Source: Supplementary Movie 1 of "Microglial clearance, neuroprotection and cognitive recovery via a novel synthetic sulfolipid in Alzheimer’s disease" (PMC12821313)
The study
The authors test what Sulfavant A (SULF A), a synthetic sulfolipid reported to bind the receptor TREM2, does to primary mouse microglia in culture and to Tg2576 mice, a model of Alzheimer's disease.

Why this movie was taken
It is an untreated control, to be compared with co-cultures given 10 µg/mL SULF A. Primary cortical neurons from wild-type newborn mice were cultured with purified primary mouse microglia, at one neuron to two microglia, on day 11 in vitro. It is a single greyscale field that looks like transmitted-light (phase-contrast) imaging; no fluorescent marker is described for it, and nothing in the frames labels which cells are neurons and which are microglia. One image every 20 min for 24 h (73 frames). No clock or scale bar is visible in the frames seen.

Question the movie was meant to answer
How, if at all, do the cells in an untreated co-culture move and change shape over 24 h?

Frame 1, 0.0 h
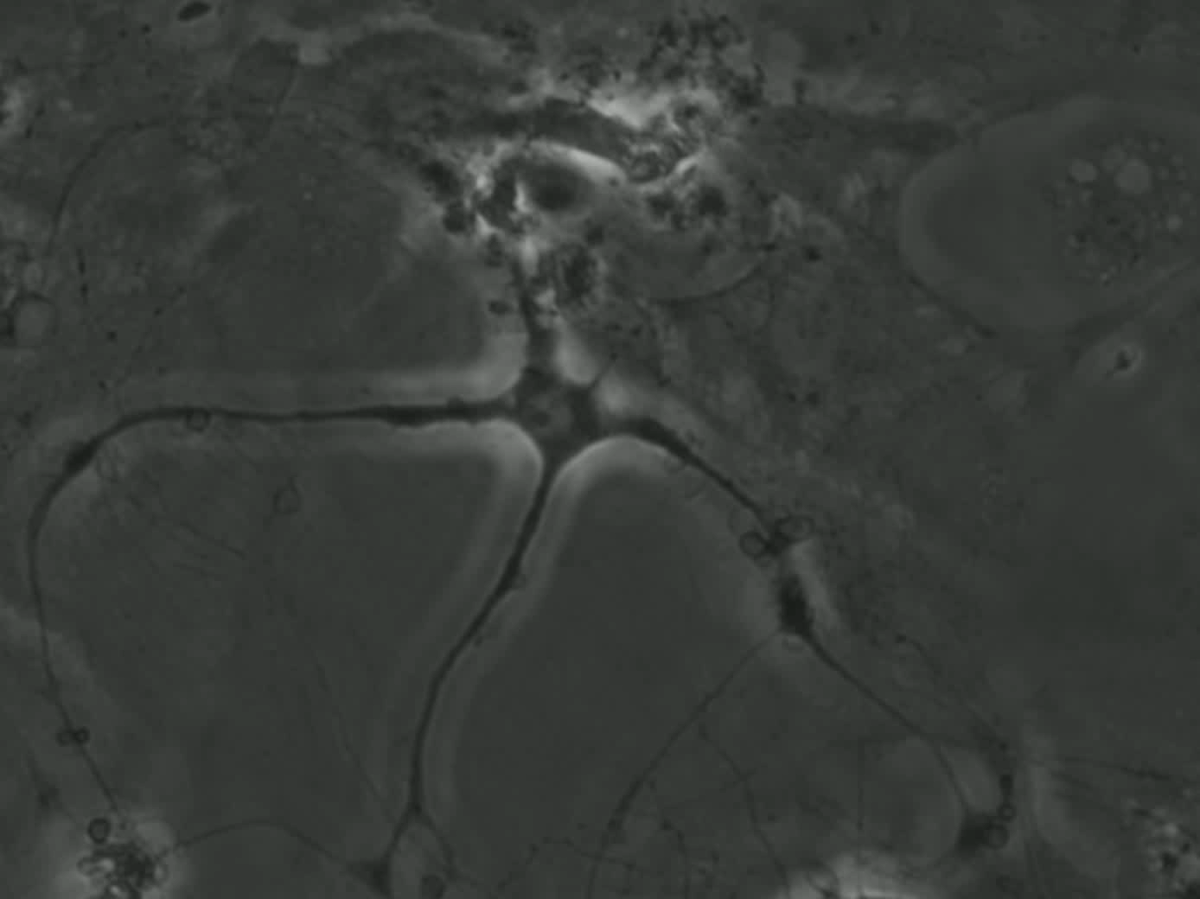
This co-culture pairs cortical neurons, which build and maintain long processes on microtubules and actin, with microglia, the brain's phagocytes, which crawl, extend actin-driven protrusions and clear debris, partly through receptors such as TREM2. With no SULF A added, the film asks how much these cells move and reshape on their own, the baseline for judging the drug.

The central cell is probably a neuron, since its compact body, with a nucleus faintly visible, gives off four main processes, three of them long, tapering and in places branching far from the soma. Shape alone cannot exclude another glial type or a ramified microglia. It looks attached and intact: its processes are continuous, and their local swellings could be cargo, varicosities or touching cells, so they are not by themselves evidence of degeneration. Finer neurites cross the substrate below it, some meeting its branches.

Its upper process runs into a crowded cluster of granular, refractile material and cell bodies, perhaps phagocytes with debris or dying cells. To one side lies a broad, thinly spread cell packed with vacuoles around its centre, which suggests a glial cell, possibly a microglia with a loaded endolysosomal system. One frame cannot show motility, contact dynamics or engulfment.

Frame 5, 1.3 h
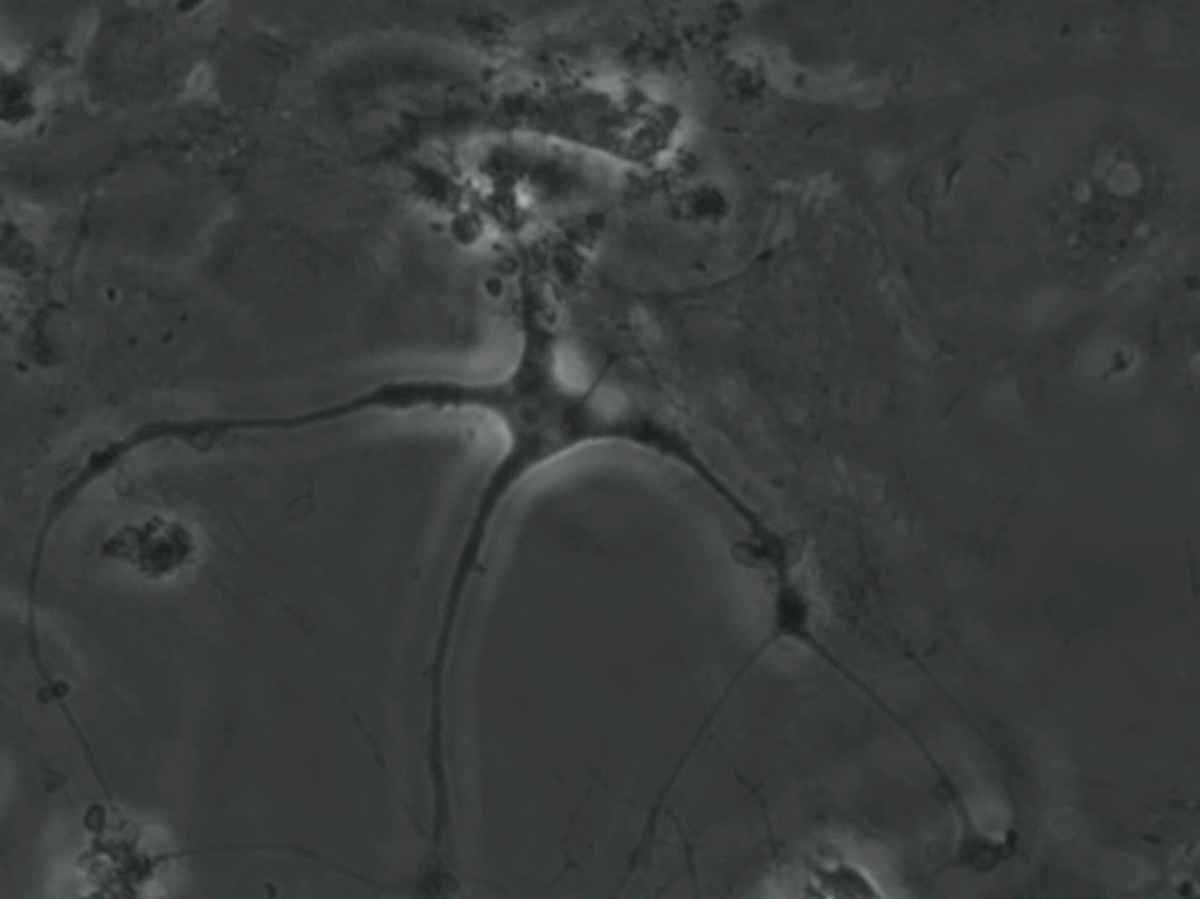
The central cell keeps its main processes attached but reshapes them. Its lower process swings and straightens, its lateral process thickens near the soma, and the contour between the processes bows outward. These changes build over successive frames, which points to shifting cytoskeletal tension and adhesion rather than retraction. From its shoulder, a short spike lengthens into a fine arching filament, clearest from 0.7 h on, probably actin-driven. On the lateral process, a pair of round bodies creeps toward the soma, far more slowly than typical fast axonal transport, so they are probably attached to a process that is itself shifting.

A granular, compact body absent at the start appears by 0.3 h, approaches the lateral process, turns along it and then backs away, changing outline throughout. It could be a debris-laden microglia probing the neighbourhood, but loose debris moved by medium remains possible. No engulfment is visible. The vacuolated cell loses its distinct margin but keeps its vacuoles; flattening or a focus change could explain this.

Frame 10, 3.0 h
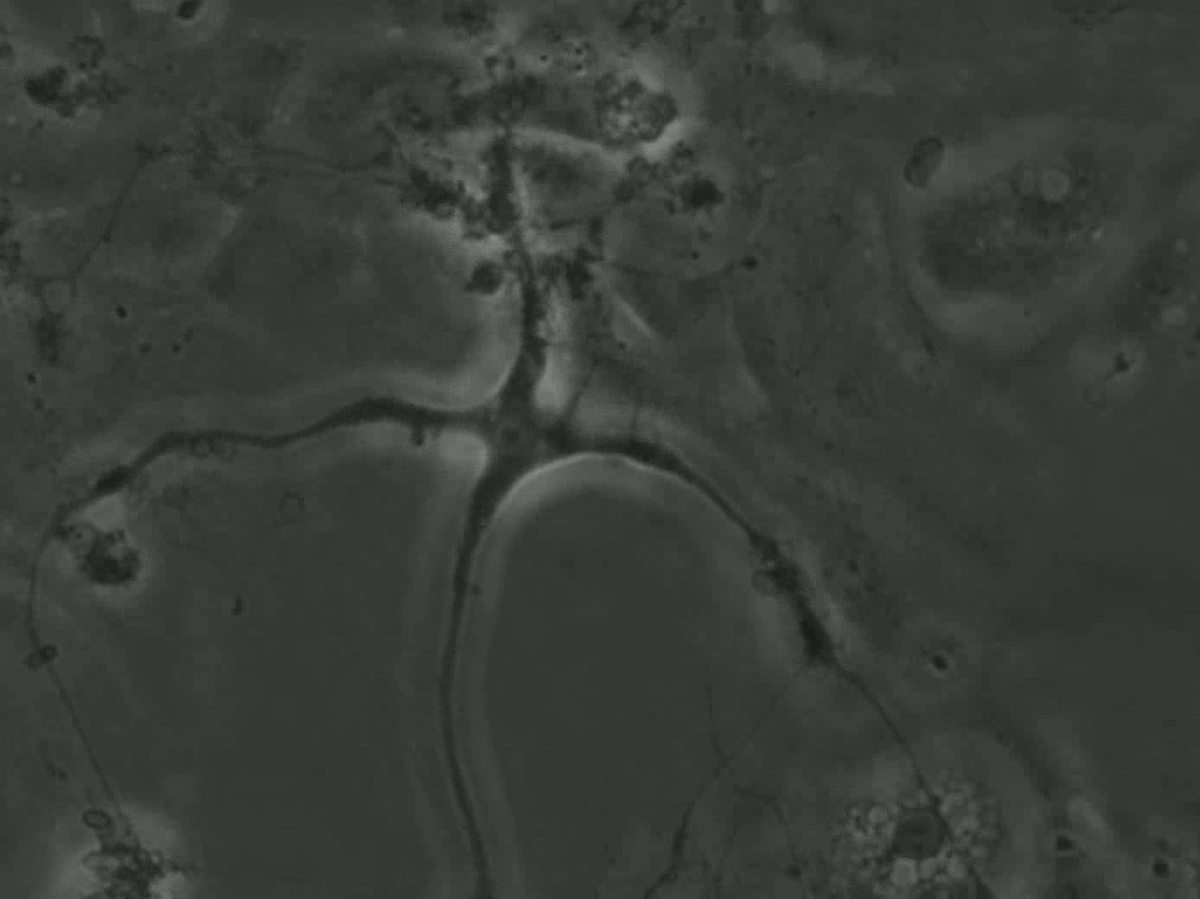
The culture's glia are active without the drug. A second vacuole-packed cell comes in beside the neuron's branched process: only a refractile edge shows at 1.3 h, but by 1.7 h its body and thin skirt are visible, and it then stays there. The process's end now crosses it. The vacuoles and spreading fit a phagocytic microglia, though another stressed glial cell is possible, and no uptake is visible. The earlier vacuolated cell regains a clear margin from about 2.3 h, so its edge loss was reversible, probably spreading or focus.

The granular body repeatedly changes shape and ends against the opposite process; this favours a crawling cell over loose debris.

The neuron's soma shifts slightly away from the granular cluster while its upper process straightens and becomes easier to trace, probably under tension. The arched filament shortens to a spike between 1.7 and 2.0 h, consistent with exploratory, actin-based protrusion. The lower process swings sideways, and the fine neurites that met its end are no longer visible, perhaps detached or out of focus. The main processes stay continuous.

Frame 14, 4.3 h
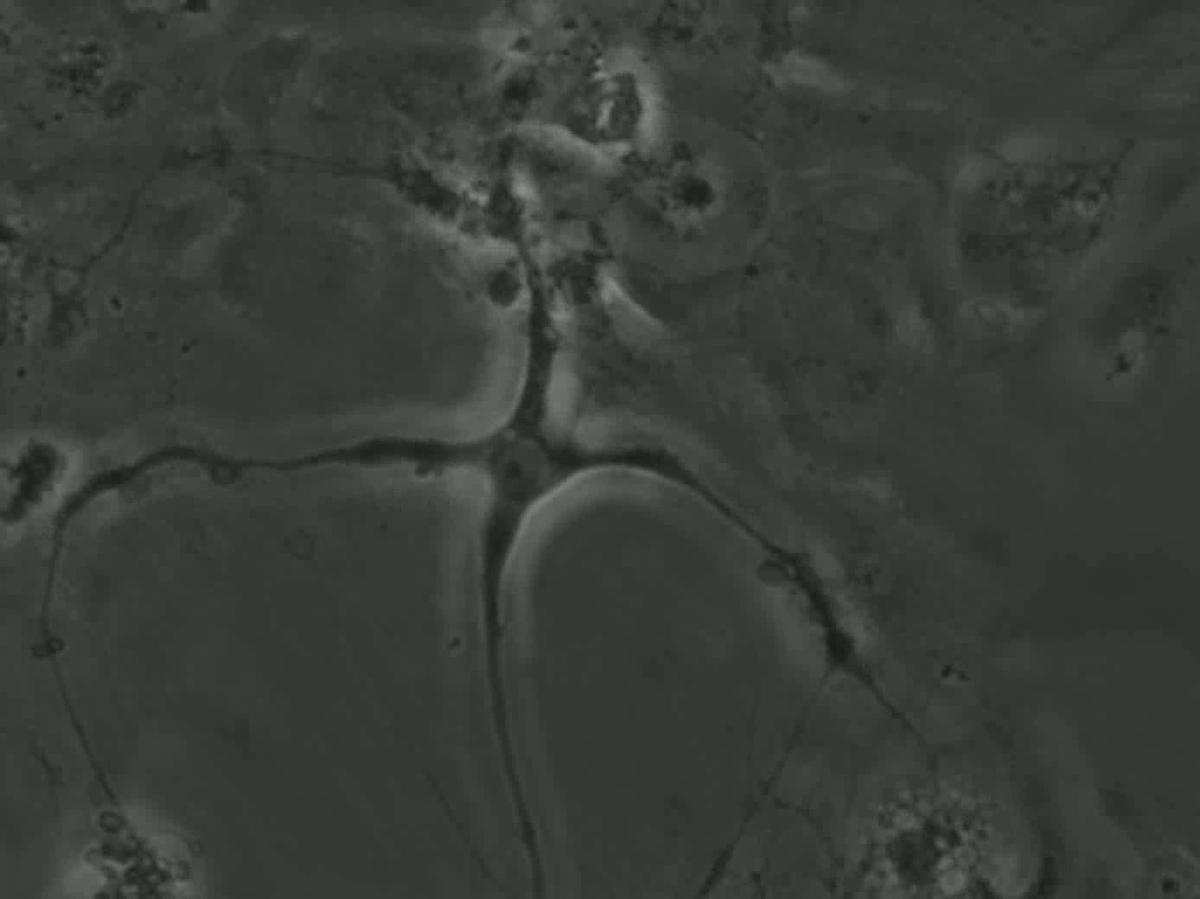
The granular body behaves increasingly like a motile phagocyte, probably a microglia. It lies inside the bend of the neuron's lateral process until 3.3 h, then by 3.7 h is on the outer side, where it touches the bend before edging away by 4.3 h. It probably crossed over or under the process, though a second, similar cell is possible. The process stays continuous, so contact causes no visible damage or uptake.

The neuron is remodelling while staying attached. Its lateral process loses its waviness, its lower process swings further, and its soma keeps moving away from the cluster, probably through changing tension and adhesion. The shoulder spike fades, consistent with actin-based retraction, while the nucleus and probable nucleolus become clearer. The opposite process's fine branch stands out, but its tip is no longer traceable across the lower vacuolated cell.

The upper vacuolated cell narrows again. Its large vacuole stays in place but at 4.3 h is partly hidden by dark strands crossing the cell, probably loose debris, so nothing suggests that it emptied or fused.

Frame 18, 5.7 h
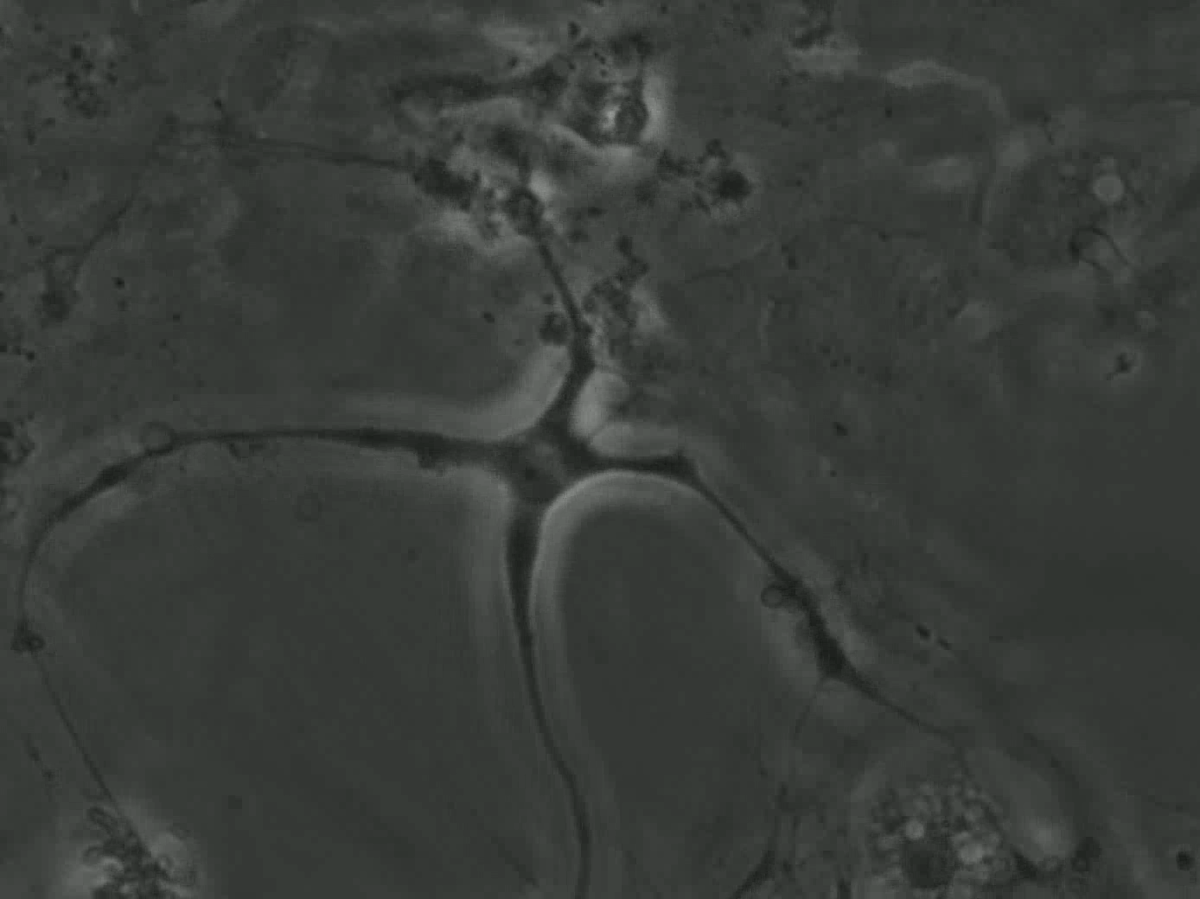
The neuron keeps changing its geometry without losing a main process. Its upper process tilts as the soma shifts sideways: from 5.0 h the stretch nearest the cluster shows as a thin, straight strand, and the thick part shortens toward the soma. That fits a process under tension, with cytoplasm redistributing along it, although clearing of overlying cells would also expose it. The lateral process straightens further, its bend moves outward, and the lower process's far end swings sideways, so the arbor is probably rebalancing tension against its adhesions.

Granular cells stay active around it. The one beside the upper process broadens and loosens by 5.3 h, then extends along it toward the soma, while a small granular body keeps its contact on the other side. Both are probably phagocytes, but no uptake is visible. The motile body near the lateral bend leaves view by 5.3 h.

The upper vacuolated cell keeps its large vacuole throughout, briefly crossed by dark strands again at 5.3 h, while its margin spreads and fades again.

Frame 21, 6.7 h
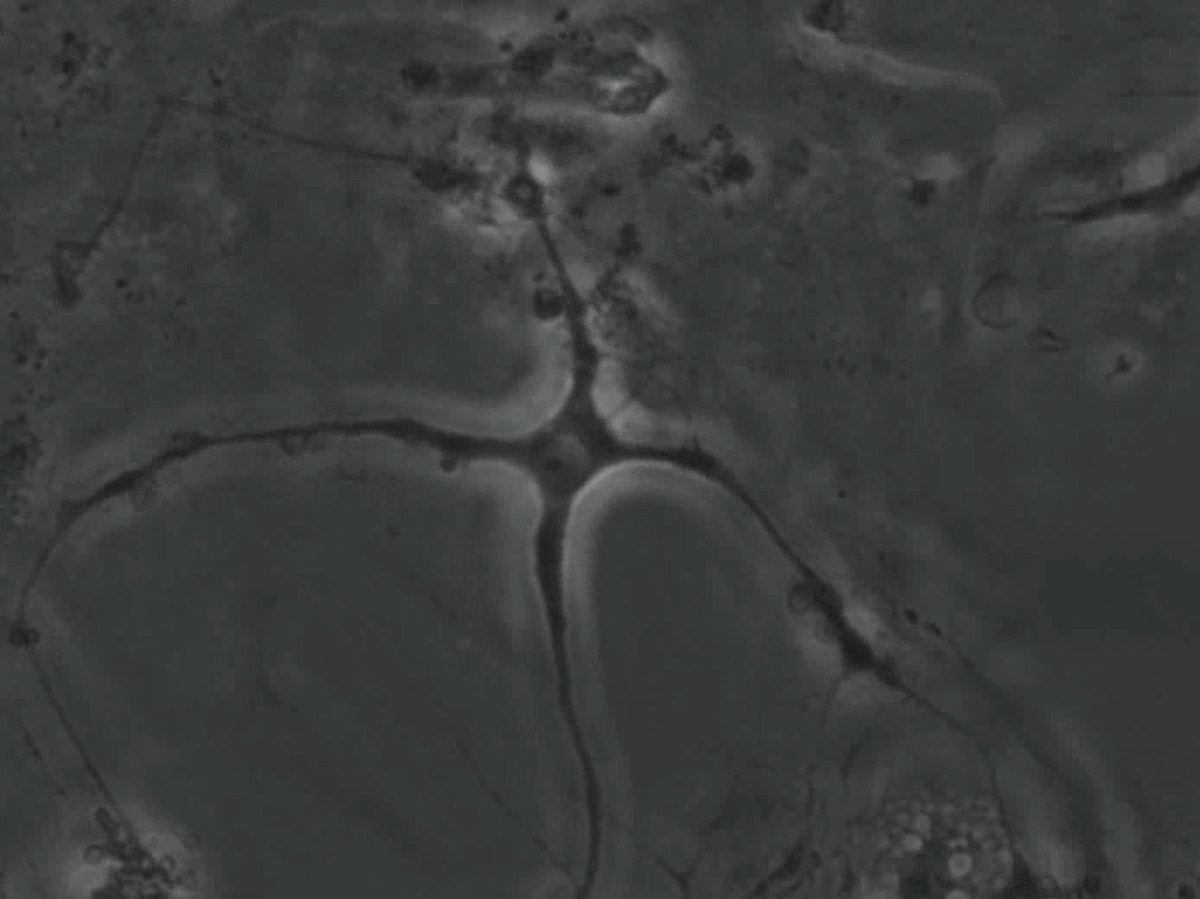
The neuron's centre moves as a unit while parts of its outer arbor hold fast. The soma, the base of its lower process and the swelling on the branched process shift together away from the lateral process, whose far attachment stays put, so its bend is drawn inward. This fits a cell pulled by unequal process tension against a firm adhesion, not one retracting. The small bodies on the lateral process travel with it, supporting attachment over independent transport. At the shoulder, fine spikes remain, probably actin-based.

The upper vacuolated cell shows a clear oval margin at 6.3 h, but by 6.7 h a dark, tapered body lies beside its large vacuole. The cell probably contracted quickly into a thicker shape, though a second cell may have entered.

A compact body stays beside the upper process and slips slightly away from the soma, without visible uptake. Fine strands again reach the lower process's end, so earlier detachment is less certain; focus or regrowth could explain it.

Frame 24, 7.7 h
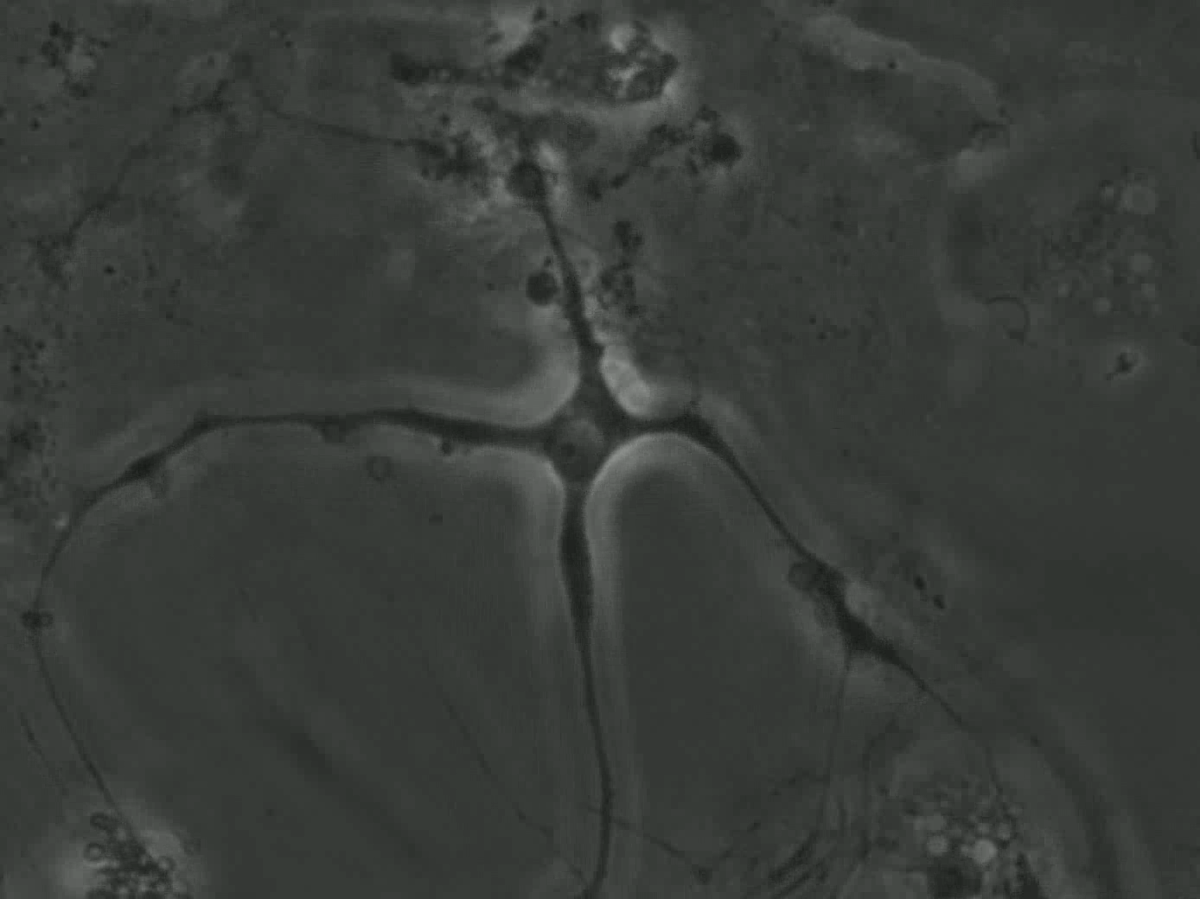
The vacuolated glial cell beyond the neuron's branched side spreads again quickly. The dark tapered body is gone by 7.0 h, leaving a broad, thin region where vacuoles become clearer by 7.7 h. Reversible contraction now looks more likely, although a second cell leaving the field would also fit.

The neuron's soma keeps shifting toward its branched process while its lower process straightens. The lateral process's bend and swellings move toward the soma, so its outer attachment is no longer holding fast, although its far end stays anchored at the granular material. One outer round body also closes on an inner one, so these bodies do not simply travel as a unit; sliding or local shortening could bring them together.

The granular cell beside the upper process condenses, and the compact body opposite briefly shows a second lobe against the process before rounding up, without visible uptake. Near the cluster, a fine neurite's kink shifts steadily as a faint body appears beside it from 7.0 h, perhaps a cell pulling on it.

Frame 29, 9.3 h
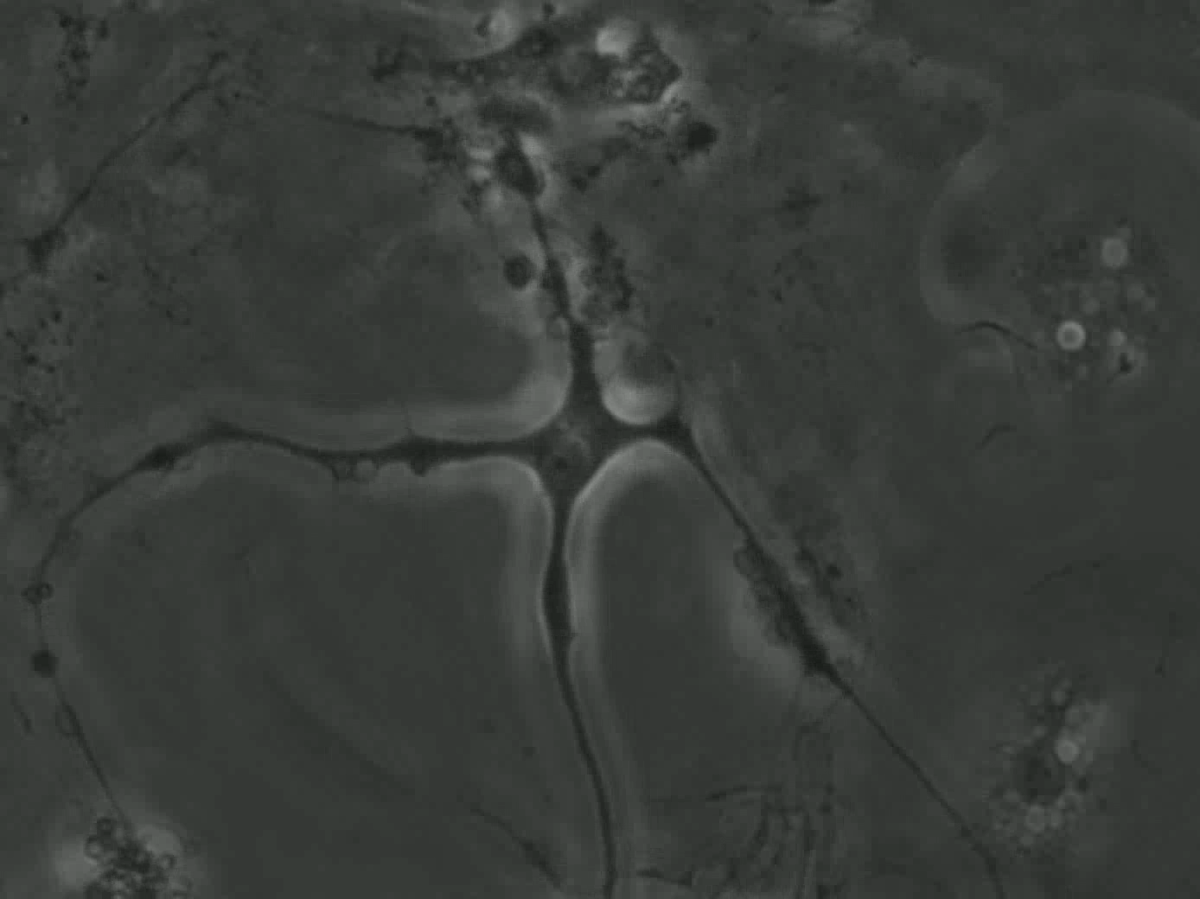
The lower vacuolated cell, which had stayed put for hours, now crawls away from the neuron's branched process, becoming more compact by 9.3 h. That is active migration, still consistent with a microglia. The process survives the separation: its thin end stays continuous and becomes a straight strand clear of the cell, probably under tension. Granular material gathers along its outer side, most obvious from 8.7 h, perhaps another phagocyte, but no uptake is visible.

The neuron's soma reverses its drift after 8.3 h, moving back toward the lateral process, which sags slightly; the force balance among its attachments has probably shifted. A dark bead appears on that process's far strand by 9.3 h. It could be cargo, a varicosity or a passing body, and one bead does not show degeneration.

The upper vacuolated cell regains a broad, rounded skirt by 9.0 h, with its vacuoles inside, supporting repeated spreading. Near the cluster, the kinked neurite straightens onto a dark body, as if pulled taut.

